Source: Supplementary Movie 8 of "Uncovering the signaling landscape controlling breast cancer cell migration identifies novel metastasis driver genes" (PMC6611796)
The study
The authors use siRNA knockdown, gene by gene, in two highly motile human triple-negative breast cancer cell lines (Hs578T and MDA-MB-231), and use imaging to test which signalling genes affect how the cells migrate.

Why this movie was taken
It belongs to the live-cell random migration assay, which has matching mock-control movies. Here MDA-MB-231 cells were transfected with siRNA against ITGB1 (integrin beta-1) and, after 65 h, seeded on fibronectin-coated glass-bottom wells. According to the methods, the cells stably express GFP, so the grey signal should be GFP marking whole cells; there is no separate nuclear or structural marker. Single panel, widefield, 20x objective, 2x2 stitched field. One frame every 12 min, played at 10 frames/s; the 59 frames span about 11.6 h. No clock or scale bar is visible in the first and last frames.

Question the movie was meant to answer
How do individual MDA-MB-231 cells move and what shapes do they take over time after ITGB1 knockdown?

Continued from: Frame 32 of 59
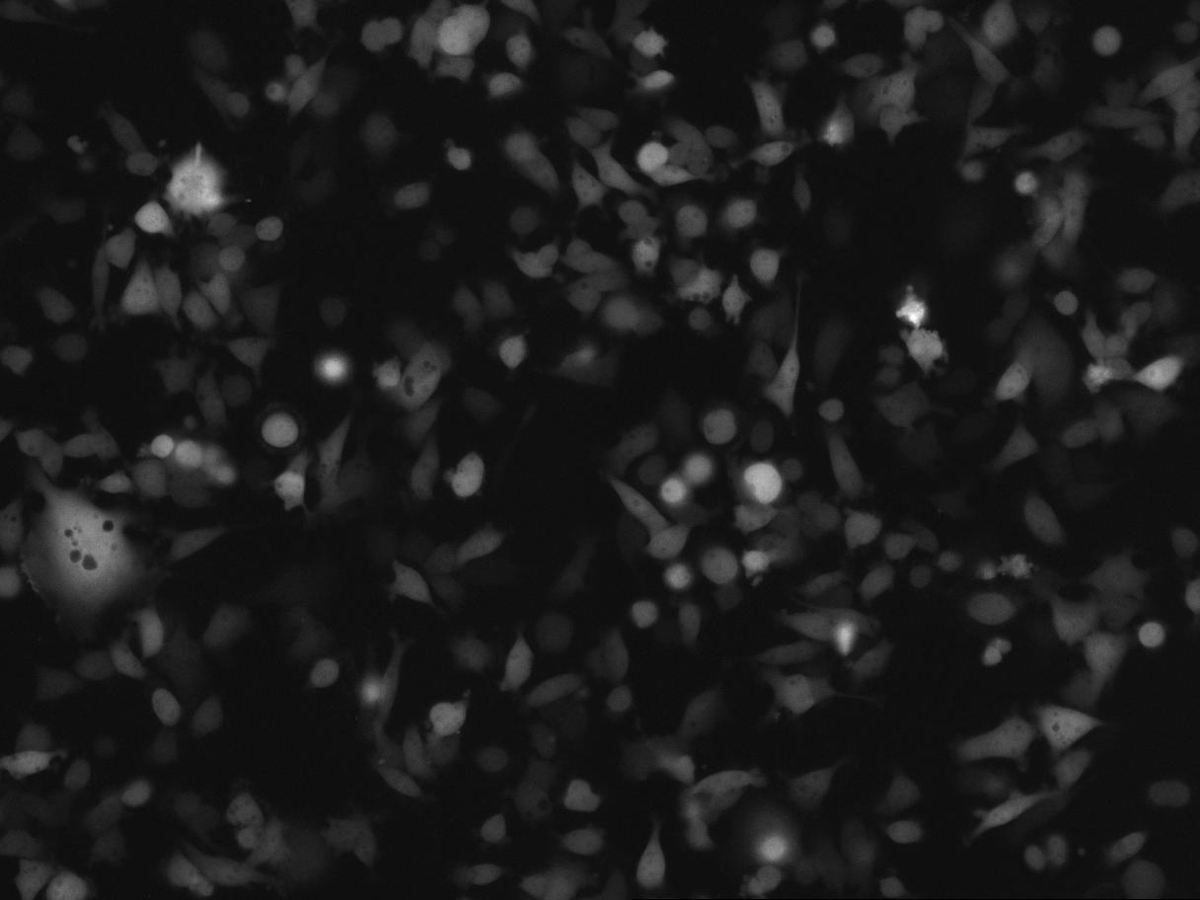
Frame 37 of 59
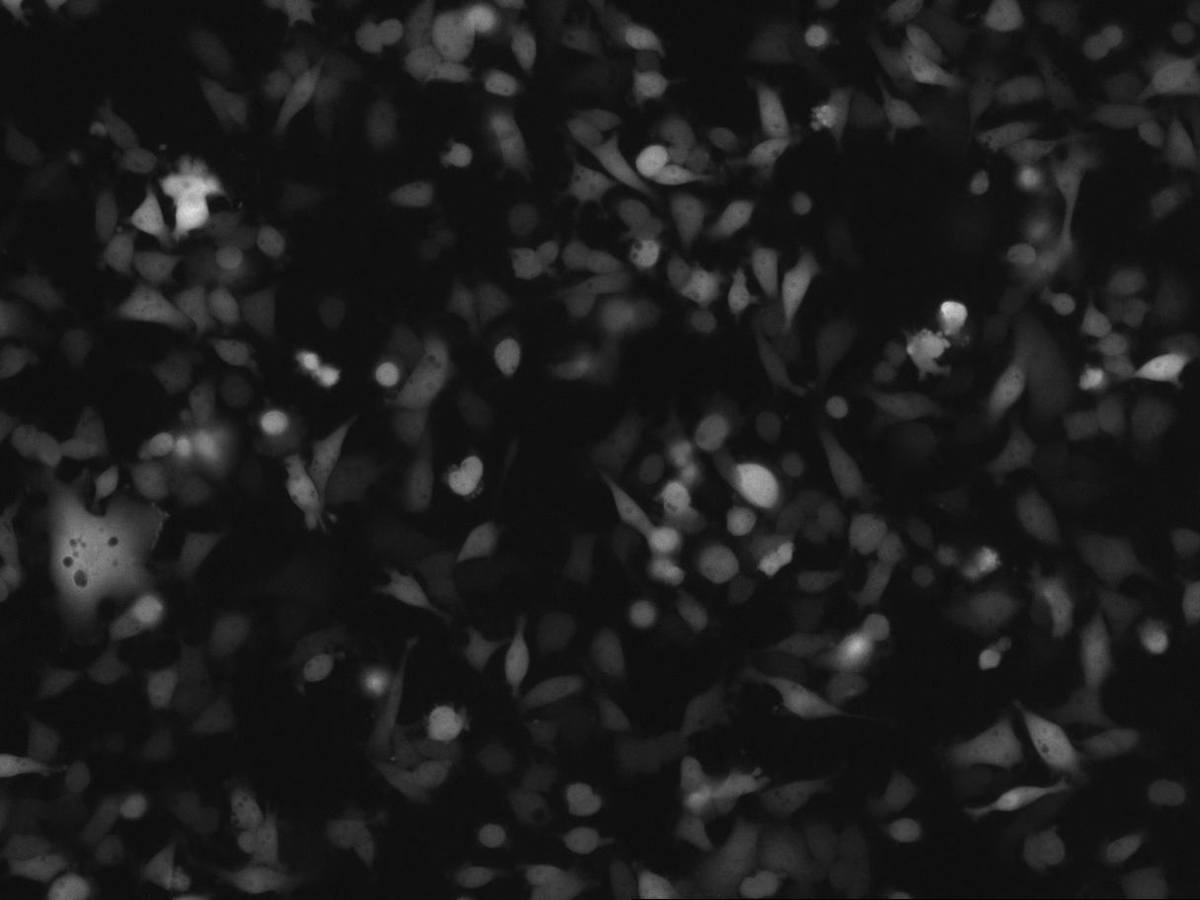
Polarity can now be seen to reverse. The long-threaded spindle near the field's centre loses grip at its swollen end, and its body moves toward the thread's tip while the thread shortens; within about 36 minutes the thread has been taken up and the body lies near where the tip was anchored, trailing a thin end. I earlier read the thread as an unreleased rear, but it evidently became the front, perhaps because its anchored tip gave enough traction to pull the body along; elastic recoil toward the surviving anchor would look similar.

The vacuolated giant gives up its long-held process and flattens into an angular shape with a broad lamella on the opposite side, so release and re-spreading are still possible. The ruffling cell re-extends branched lobes from its mound, again with little travel.

The tight sphere formed from an earlier crawler splits in two within 12 minutes, after about 3.4 hours of roundness. Mitosis is likely, perhaps delayed, but its parts stay small and bright without respreading, so fragmentation remains possible. The large central sphere becomes egg-shaped without dividing, which weakens the mitotic reading. The bright body that regathered from the bleb chain compacts and smooths instead of dispersing, which weakens the case for death, while its ragged neighbour extends spikes.

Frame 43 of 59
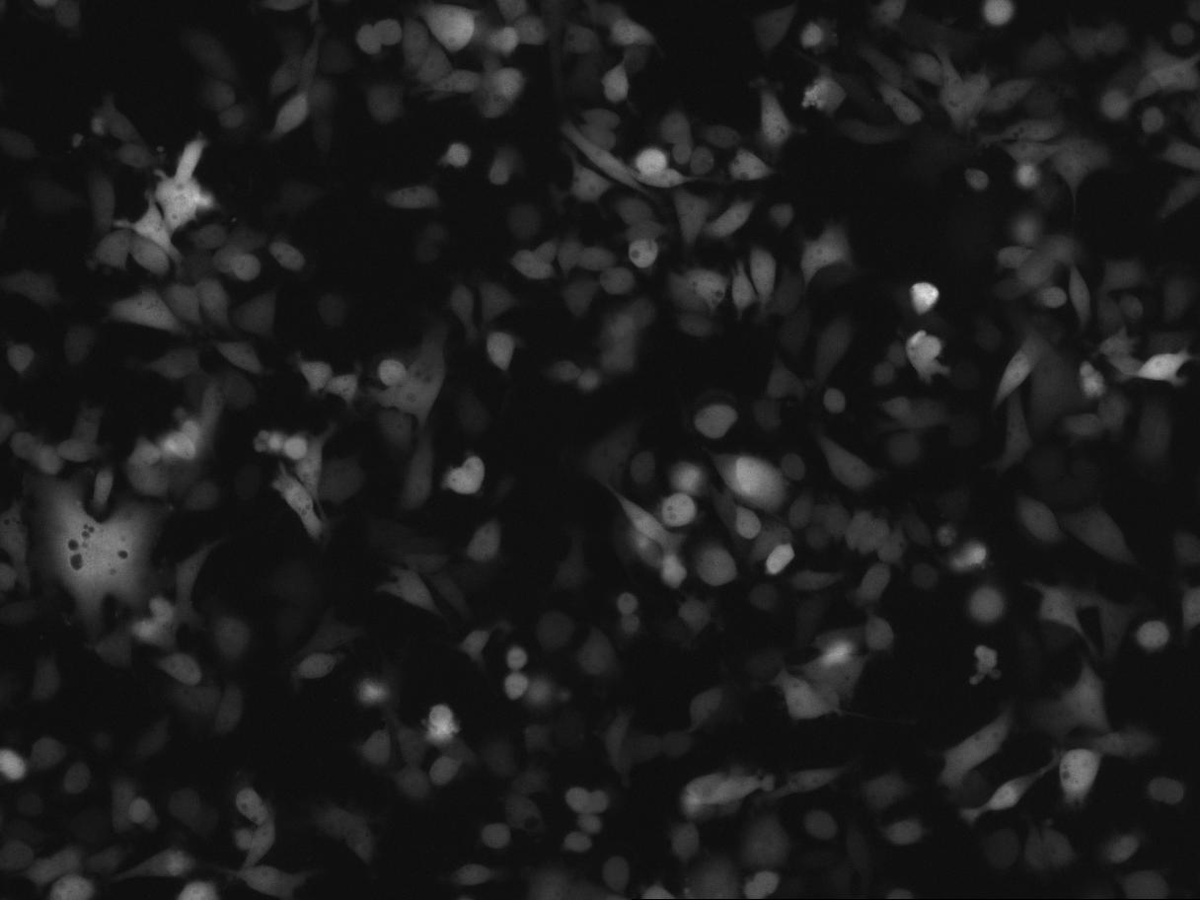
Mitosis now accounts for more of the rounding, and one cell shows nearly the whole sequence. A thin spindle below the field's centre draws in both ends and rounds up within about 24 minutes, stays spherical, then becomes two touching daughters in the last 12. The small bright pair I thought might be fragments has dimmed, spread into angular shapes and moved apart, so division is the better reading. An isolated sphere near the giant also splits late, though its lobed products leave blebbing possible, and a flat cell right of the central cluster becomes a sphere, perhaps entering mitosis.

The large central egg-shaped cell softens and seems to spread a tapered margin without dividing, further weakening the mitotic reading, although an overlapping cell could give that outline. A small round cell at lower right keeps changing blebs, probably dying.

The bright compact cell draws away from its ragged neighbour as their link disappears. The ruffling cell extends a blunt process, and the giant reshapes its margins, both with little travel.

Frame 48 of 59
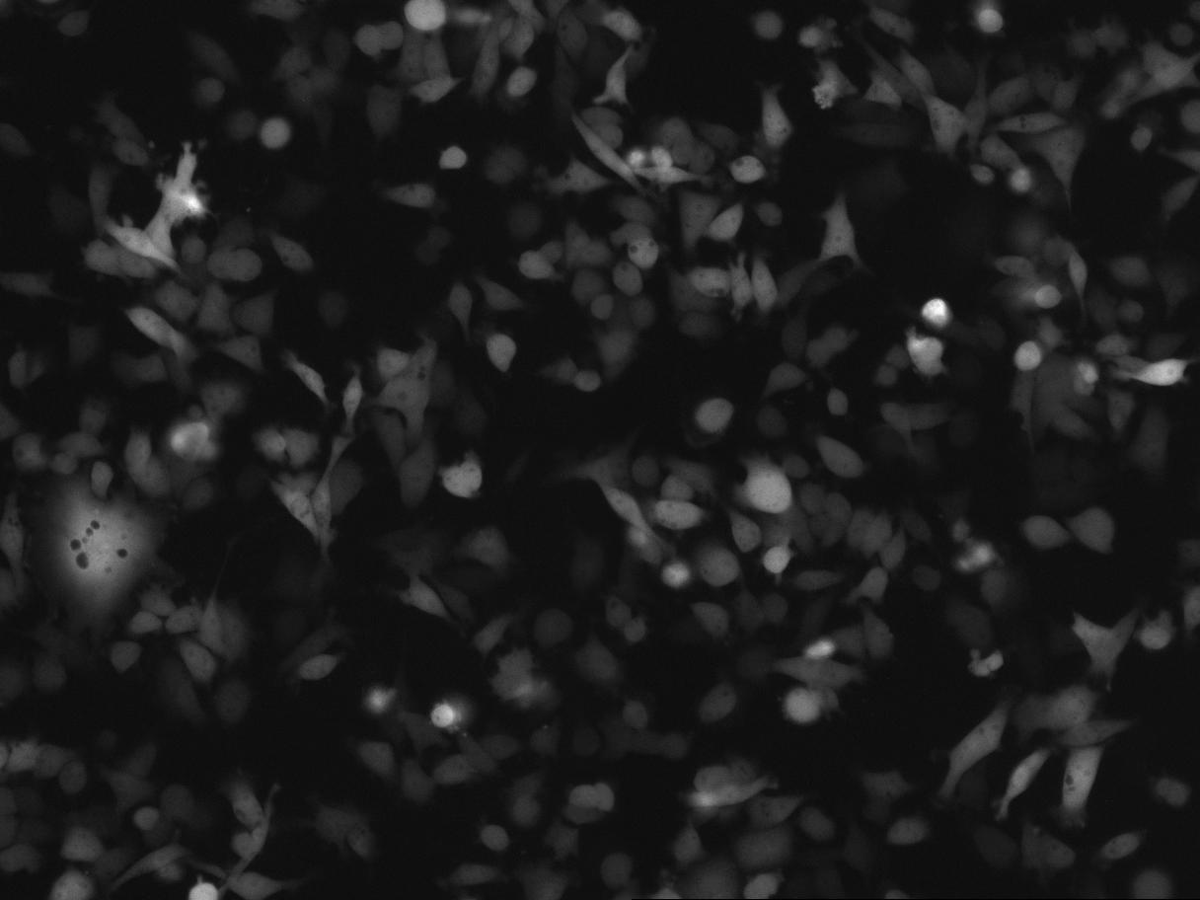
Mitosis keeps driving much of the fresh detachment and reattachment. The sphere right of the central cluster, probably the flat cell that rounded up earlier, splits within 12 minutes, and its products dim as they flatten. The new daughters below the field's centre respread into a low, spiky patch, while a sphere lying over a spindle in the upper centre becomes two touching cells in the last 12 minutes. That upper-centre cell has been round or oval since the start, so its shape long preceded this division. Attached cells also round up late, including a spindle near the upper left, probably entering mitosis. Substrate grip seems to be rebuilt quickly after some divisions.

The two lobes of the cell right of the giant flatten into adjoining, ragged bodies with a seam between them. This fits two daughters respreading against each other, so division remains the better reading, although failed cytokinesis could look similar at this stage.

The large central cell compacts and forms a ragged, ruffle-like edge on one side without moving off. The vacuolated giant withdraws its angular corners, and the ruffling cell narrows its upper process and broadens below; both stay near their places, so reshaping still yields little travel.

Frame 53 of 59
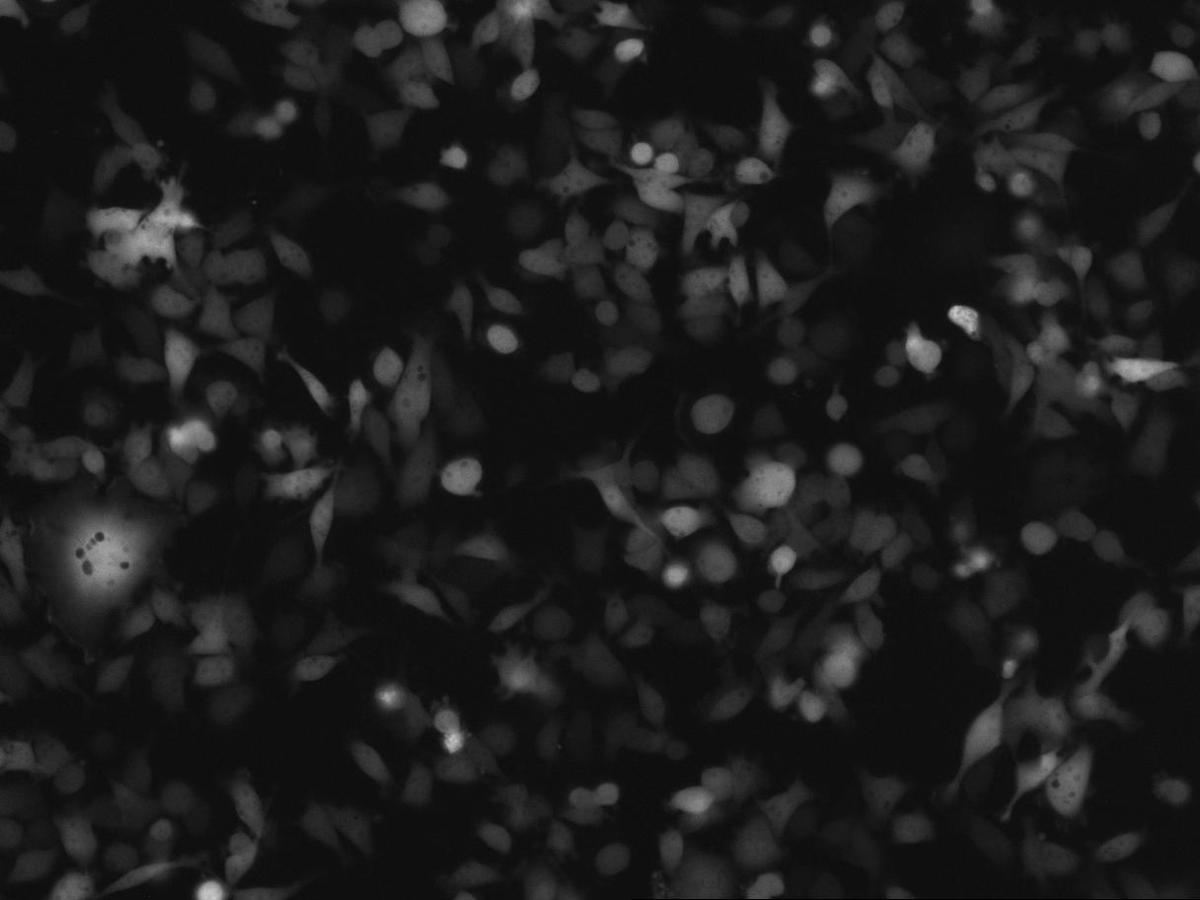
Mitosis again explains most of the fresh rounding. Right of the central cluster, one of two paired cells rounds up within about 24 minutes, splits within the next 12, and its daughters dim as they settle; its partner then rounds too, probably entering mitosis. The sphere near the upper left, which rounded from a spindle about an hour earlier, becomes two touching cells, and one below the central cluster breaks into two irregular products in the last 12 minutes. Other spheres have stayed round and in place for hours without dividing, so poor spreading, not only mitosis, keeps cells round here. Re-adhesion is not always quick, as I suggested: the upper-centre daughters are still smooth spheres an hour after separating.

At lower right, a long-round cell gains a dimmer neighbour that moves up and rounds against it, so their joint oval outline is contact rather than division. A triangular cell beside them stretches into a thin, branched spindle reaching them. The ruffling cell withdraws its upper process and spreads a lobed lamella sideways, again changing polarity with little travel, while the bright compact cell drifts farther from its ragged neighbour and the giant stays put.

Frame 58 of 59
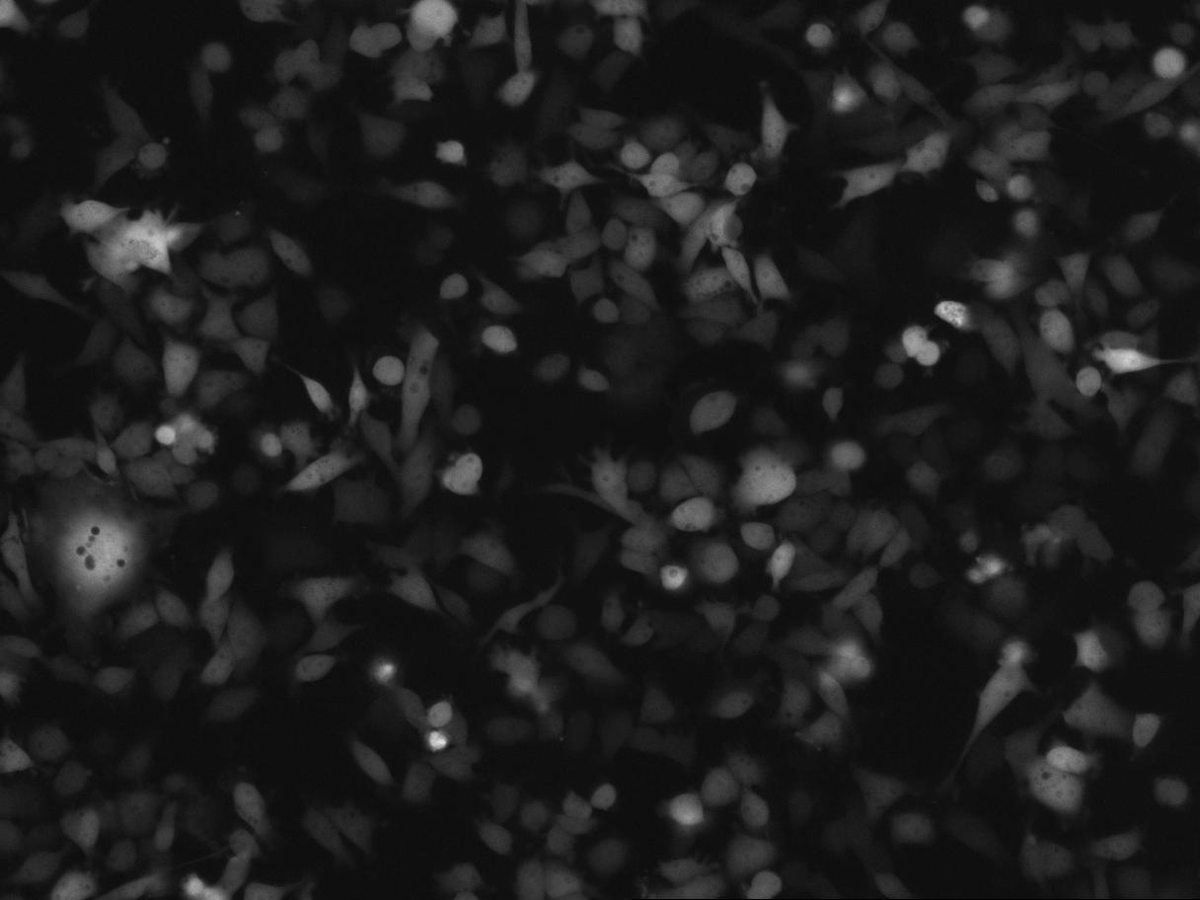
Contact between cells can now be mistaken for division. At lower right, the two touching rounded bodies are the long-round cell and the dimmer neighbour that moved against it, so no division is seen there. Just below, a bright spindle swings against a vacuolated cell, withdraws its tail and rounds up partly on top of it within about 36 minutes, perhaps because the neighbour offers more hold than its own grip on fibronectin. The branched cell, stretched toward the pair, lets go within the first 24 minutes and recoils into a compact, spiky body, as expected when contractile tension outlasts weak grip.

Rounding does not always end in division. Right of the central cluster, the rounded partner holds its sphere for about 24 minutes, then spreads into a dim, ragged patch without clearly splitting, while a pale sphere above that cluster tapers into a lemon shape. The ragged neighbour of the bright compact cell develops round lobes, which could be late division, blebbing or two overlapping cells. Near the upper right edge another cell rounds up.

The upper-centre daughters have begun to dim and flatten, so re-adhesion can take about two hours. The ruffling cell contracts its lobes into a spiky, fan-edged body, while the giant keeps a thin skirt of lamella around its domed centre; neither travels far. Attributing this to ITGB1 loss still requires the mock control.

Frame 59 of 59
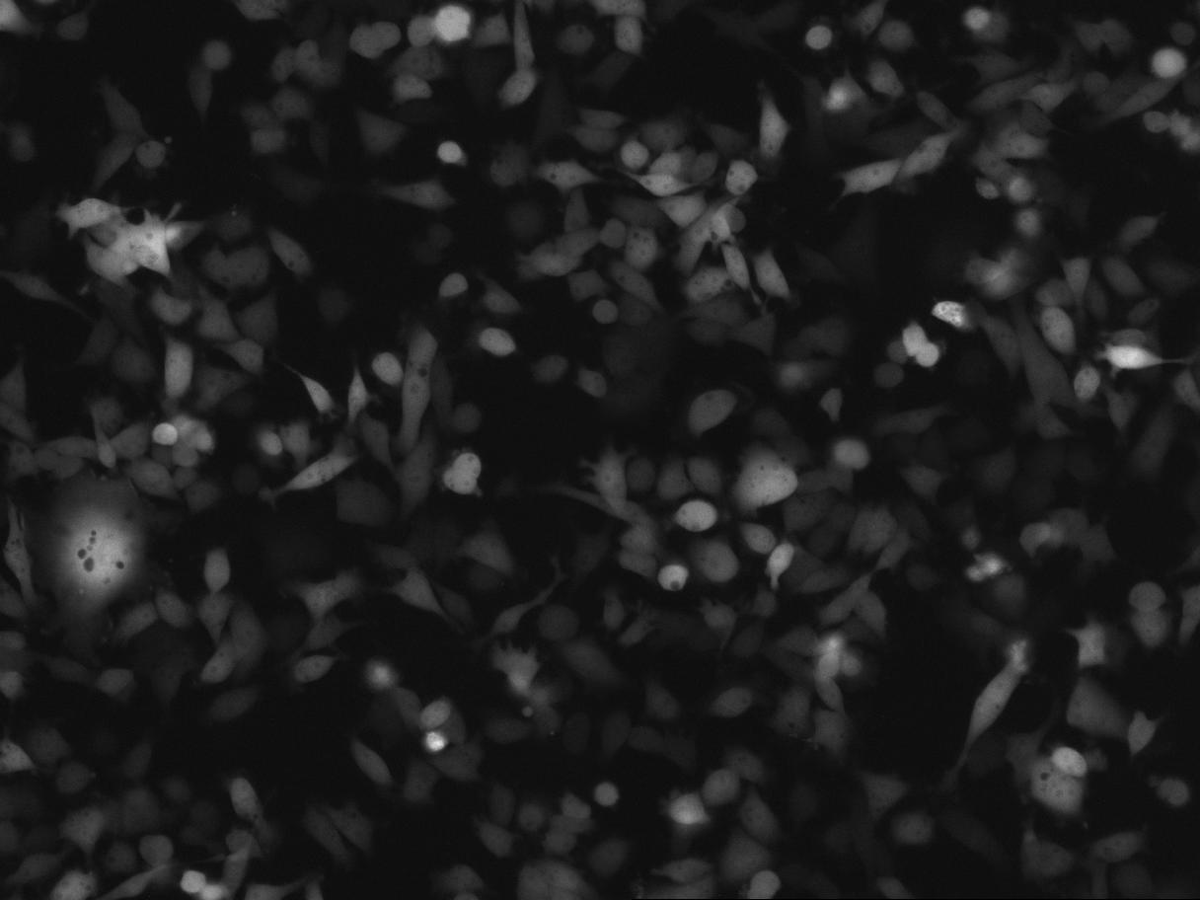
Over the last 12 minutes the cells keep remodelling their edges, but most stay near where they were, so shape again changes faster than position. At lower right, the long-tailed cell draws in its side corner and narrows into a slender spindle. Both ends stay extended, as expected if a lateral protrusion fails while grip holds along the long axis. The compact, spiky cell beside it re-extends a pointed corner, so it can still protrude after its recoil. Right of the central cluster, a dim ragged cell replaces its finger-like edge with a smooth lobe, perhaps by retraction, though overlapping cells obscure this. Near the top edge, a large bright cell shifts and rounds, possibly entering mitosis.

The vacuolated giant and several spheres barely change. Across the movie, crawling, division and apparent death coexist, with adhesion often lost and rebuilt. Unstable polarity with little travel fits weakened β1 grip, but GFP cannot show knockdown in individual cells, and residual β1 or αv integrins may support the crawlers.

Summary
MDA-MB-231 cells crawl by actin-driven protrusion, integrin grip and myosin-driven rear release. After ITGB1 siRNA, most cells in this field repeatedly remade their shape or stayed round but travelled little. At the start, many were round or poorly spread among spindles and a few giant cells. Some still completed crawling cycles by about 1.4 h, and the large pale cell kept one broad front for about 5 h, until it largely left the field. A bipolar spindle gripped at both ends, recoiled by about 3 h and broke into a chain of blebs at about 3.8 h, then regathered into a compact, bright body that lasted to the end, so its death is not established. Fresh rounding of spread cells often ended in division; many daughters respread within tens of minutes, but one pair took about 2 h. Many other cells stayed round in place for hours, some dividing only at the end. A threaded cell reversed its polarity between about 6.2 and 7 h. The ruffling cell kept changing fronts, and the vacuolated giant stayed near its starting place to 11.6 h. Residual β1 or αv integrins may support the remaining grip; in other work MDA-MB-231 cells migrated to fibronectin but not significantly to vitronectin (PMC2750113), so αv support may be limited.

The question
Largely, for movement and shape. Movement is uneven: most cells reshape or stay put, while a minority crawl. The large pale cell is the clearest persistent crawler (frames 1–27), the upper ruffling cell advances early (1–13) before stalling against a cluster, and the threaded spindle moves to its anchored tip (32–37). Shapes include spheres, spindles, triangles, branched or ruffled cells and broad giants, and single cells switch between them (12–21, 32–48, 53–59). In the paper's mock-control movie of the same cells (Supplementary Movie 4), cells move about three times farther per 12 minutes and about 3.5 times farther net over 2 h, are more elongated, and none were found staying round in place for 3 h, against about 40 here. This supports weaker spreading and migration after ITGB1 siRNA. It is one movie per condition, the control field is sparser, automatic tracks are approximate, and the movie does not measure the knockdown, so cause still needs replicates, β1 levels and a second siRNA or rescue.

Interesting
1. The vacuolated giant's GFP-excluding compartments shrink: its largest loses roughly three quarters of its area by frame 32, while the cell's spread area hardly changes (frames 9–32), so rounding does not explain it. It may be expelling fluid or breaking up macropinosomes or swollen endosomes. I am confident they shrink; the mechanism is a guess. Dextran uptake, LAMP1 labelling and confocal volumes would test it.

2. Roundness has two sources. Cells that round from spindles often divide within 1–2 h, but others stay round for 5 h or more, one with a thin rim of lamella on all sides before it divided late. Some may be unable to spread or polarise, others delayed in mitosis; integrin adhesion at the furrow is reported to be needed for cytokinesis in adherent cells (PMC3742740). The persistence is fairly secure, the cause is not. A chromatin marker with β1 staining of tracked cells would separate these, and would also test why daughters re-adhere after about 12–24 min in some pairs and 2 h in another.

3. One cell moved its body along a long, anchored thread (frames 32–37). A stable tip adhesion may redirect polarity, or the body may simply recoil when its other end lets go. I am moderately sure of the reversal from this one cell. Paxillin and F-actin imaging, plus laser cutting of threads, would test it.

